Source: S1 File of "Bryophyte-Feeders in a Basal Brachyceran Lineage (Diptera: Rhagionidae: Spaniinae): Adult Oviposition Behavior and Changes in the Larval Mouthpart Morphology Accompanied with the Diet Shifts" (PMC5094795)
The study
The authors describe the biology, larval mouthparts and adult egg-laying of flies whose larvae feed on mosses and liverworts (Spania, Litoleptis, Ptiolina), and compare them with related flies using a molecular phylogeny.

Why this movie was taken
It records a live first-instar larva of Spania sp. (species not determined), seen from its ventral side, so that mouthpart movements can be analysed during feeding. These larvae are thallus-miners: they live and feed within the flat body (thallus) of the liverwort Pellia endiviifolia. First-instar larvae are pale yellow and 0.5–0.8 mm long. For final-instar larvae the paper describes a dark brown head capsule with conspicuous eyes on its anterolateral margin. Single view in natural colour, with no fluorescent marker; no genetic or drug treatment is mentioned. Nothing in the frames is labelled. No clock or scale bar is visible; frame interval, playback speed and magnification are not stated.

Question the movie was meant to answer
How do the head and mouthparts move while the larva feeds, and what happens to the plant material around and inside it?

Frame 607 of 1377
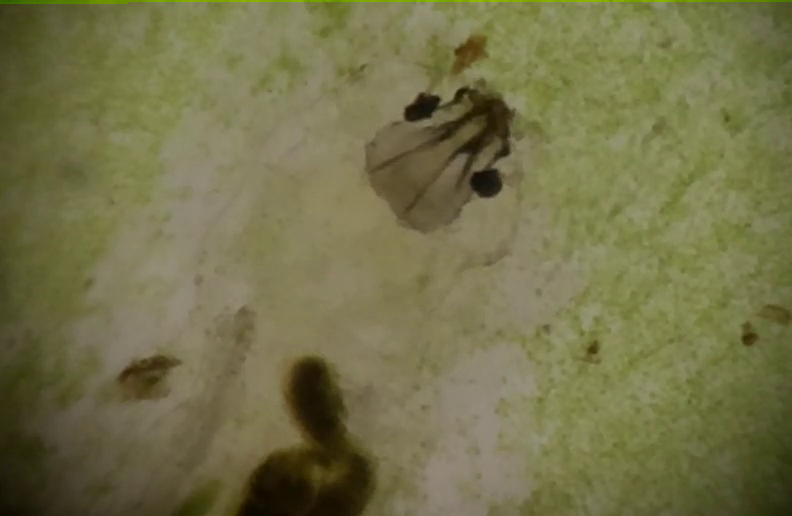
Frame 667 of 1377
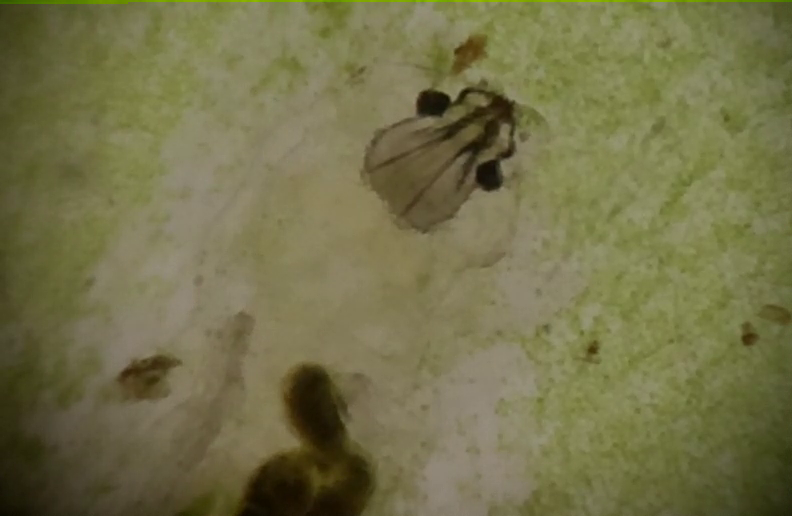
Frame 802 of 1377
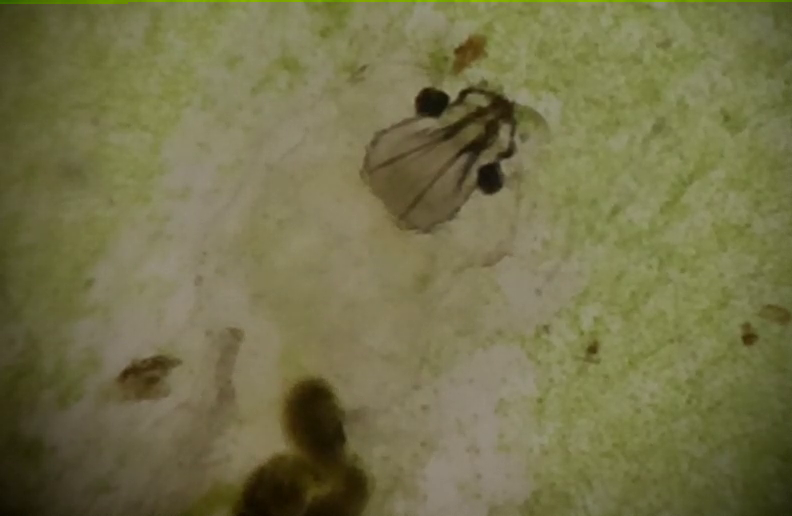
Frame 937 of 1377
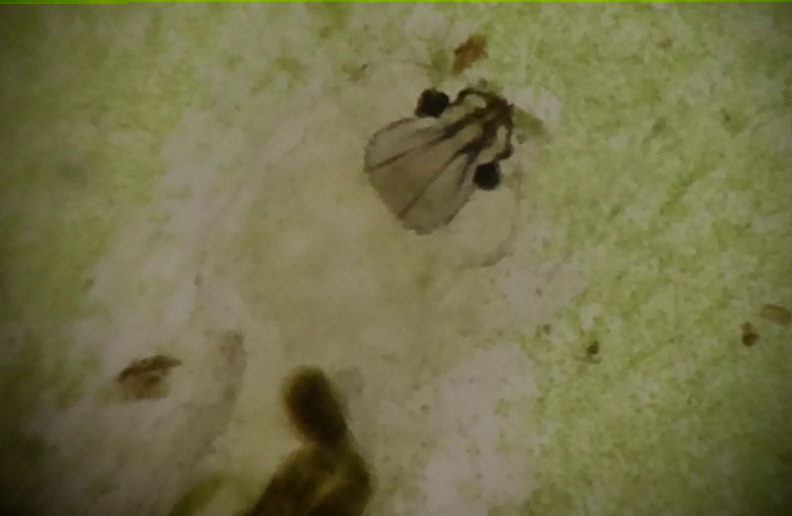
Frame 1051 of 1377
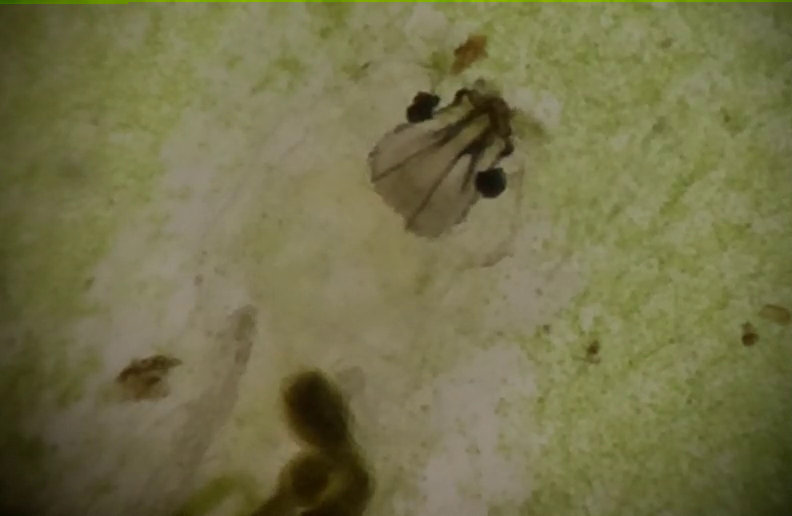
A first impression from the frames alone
Smooth convex rim at the mouthparts: peeled wall, or the edge of a fluid or air pocket?. Seen: a smooth curved green-grey rim forms next to the mouthparts, with a pale zone beyond it. It flattens into a wedge and bulges out again. Inference: the notes treat it as a flexible wall or cell layer. A smooth arc that changes curvature could also be a meniscus of cell sap, saliva or air in the newly opened space. If it is fluid, its advance and retreat could report suction or secretion, which no other part of the movie shows.

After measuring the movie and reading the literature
Plant flap pulses with a feeding larva's head
In one leaf-mining fly larva, a curved green edge beside the mouth bulged and flattened twice and, on both bulges, trembled in step with a rhythm inside the head, which fits a flexible piece of plant moved by feeding better than an air or liquid surface, although neither its material nor the cause was tested.

Three things could not be tested on this file: whether the rim is plant wall, whether fluid moves, and whether the head rhythm is the pharyngeal pump. What follows is 2 of 2 clear cycles in one larva.

A first-instar Spania larva feeds at the front of its mine in a liverwort thallus. Beside the mouthparts a smooth green-grey arc bulges, flattens to a wedge, bulges again and flattens for good. The edge stands about 9 px above a fixed chord at frames 664-709, drops to 1-4 px, returns to 9 px at 800-880 and collapses by 889. Background shift is at most 0.1 px.

A liquid or air surface is the less likely reading. Granular green matter lies inside the edge, moves with it and gathers into the wedge. Blue absorbance of the patch is nearly constant. The vacated strip matches the cleared zone beyond, there is no bubble-like ring, and the second bulge repeats the first almost point for point, as a pinned elastic sheet would. I favour a flap of wall or cells, at about 75%. Compression hides single marks, so the decisive material test failed to run.

The guess that the rim could report suction is only partly supported. In both bulges the edge trembles with a period of about 9 and 11 file frames, and a medial head strip shares that rhythm, darkening as the edge moves out. Algorithm-chosen regions carried over between bulges with r = -0.65 (p<0.01) and -0.59 (p = 0.06). Strip amplitude falls from about 0.35 to 0.08 in the flat periods.

Several results go the other way. The edge's own rhythmic amplitude does not fall when flat; a lateral head strip pulses too, with opposite sign. One of six background tests was nominally significant with the wrong sign, an earlier template test failed in one direction, and an apparent third, earlier bout was not upheld. Strip darkness does not always match rim state. The mouthpart front moves with the edge and retreats at both collapses, though four to ten times less in each beat. A levered push is therefore as likely as suction, and the sign of pressure is unknown.

The other three movies show adults. The source paper already describes suction with closed mandibles from this video; the moving edge and its rhythm were not found in the passages and figures examined. Pharyngeal pumping in fly larvae is known. Host tissue moving with it was not found in my searches. A full-rate recording with dyed sap and a wall stain would decide.

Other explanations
On material. (1) Fluid or air meniscus (first reader), about 15%. For: smooth reversible circular arc. Against: no bubble-like refractive ring, same pale colour in swept strip and beyond, green body attached to the edge, straight wedge, same shape on return. A pigment-rich sap boundary is not excluded. (2) One liverwort cell losing and regaining turgor: a subtype of the plant reading, about 25%; no scale bar, so cell size cannot be checked. (3) Larval membrane, about 10%; green granular content argues against.
On driver. (4) Mouthpart push or whole-head movement, about 40%. For: the mouthpart front moves with the edge (r = 0.68, 0.78), sits 0.5-0.7 px further out in the bulges, and retreats at both collapses (0.35 px while the edge falls about 6.7; 1.3 px while it falls about 7); lateral head also pulses. Against: front strokes are 0.06-0.13 px versus 0.5-0.6 px for the edge, so rigid carriage fails, but levered buckling of a pinned flap does not. (5) Pharyngeal suction, about 40%. For: medial strip rhythm, strong in 2 of 2 bulges and weak in both following flat periods. Against: the edge moves away from the head, the pressure sign is unknown, and the edge rhythm does not fall when flat.
(6) Codec or focus as source of the large shape changes: <3%; softening after about 960 may be focus.

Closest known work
Nearest: PMC5094795 (source, opened): same video and larva; suction of sap and fragments already stated. Left as new: the green edge, its two bulge-and-flatten cycles and its shared rhythm with the head. PMC4529123 (passages opened): Drosophila larval pharyngeal pumping by cibarial dilator muscles; same kind of rhythm, no plant response in the passages read. PMC4961969 (passages opened): spider mites empty single mesophyll cells, which collapse; seen in sections and through a stylet, not as live reversible motion. PMC8849289 (passages opened): suction pumps across arthropods; no host-tissue motion in the passages read. PMC9836506 (passages opened): liverwort-mining agromyzids; passages found were adult taxonomy. PMC5529602 and PMC4844282: search listings only.

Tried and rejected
Drift and brightness change rejected. First eye tracker confused eyes and mouthparts; replaced by box centroids. Registered-head template test: w1-to-w2 r = 0.75 passed, w2-to-w1 0.57 fell below its null limit 0.68, background template reached 0.62; not decisive. Earlier bout 475-526: hand-drawn strip oscillates (0.32) but algorithmic regions do not separate it from flat periods, so it is not counted. Dark grain beside the rim: tracking contaminated by green material when flat, so no material mark. Circular-shift p of a check rests on few bouts, includes 475-526 and uses a strip drawn after seeing the maps; not relied on. Rim rhythm as an on/off signal rejected: edge amplitude does not fall when flat.

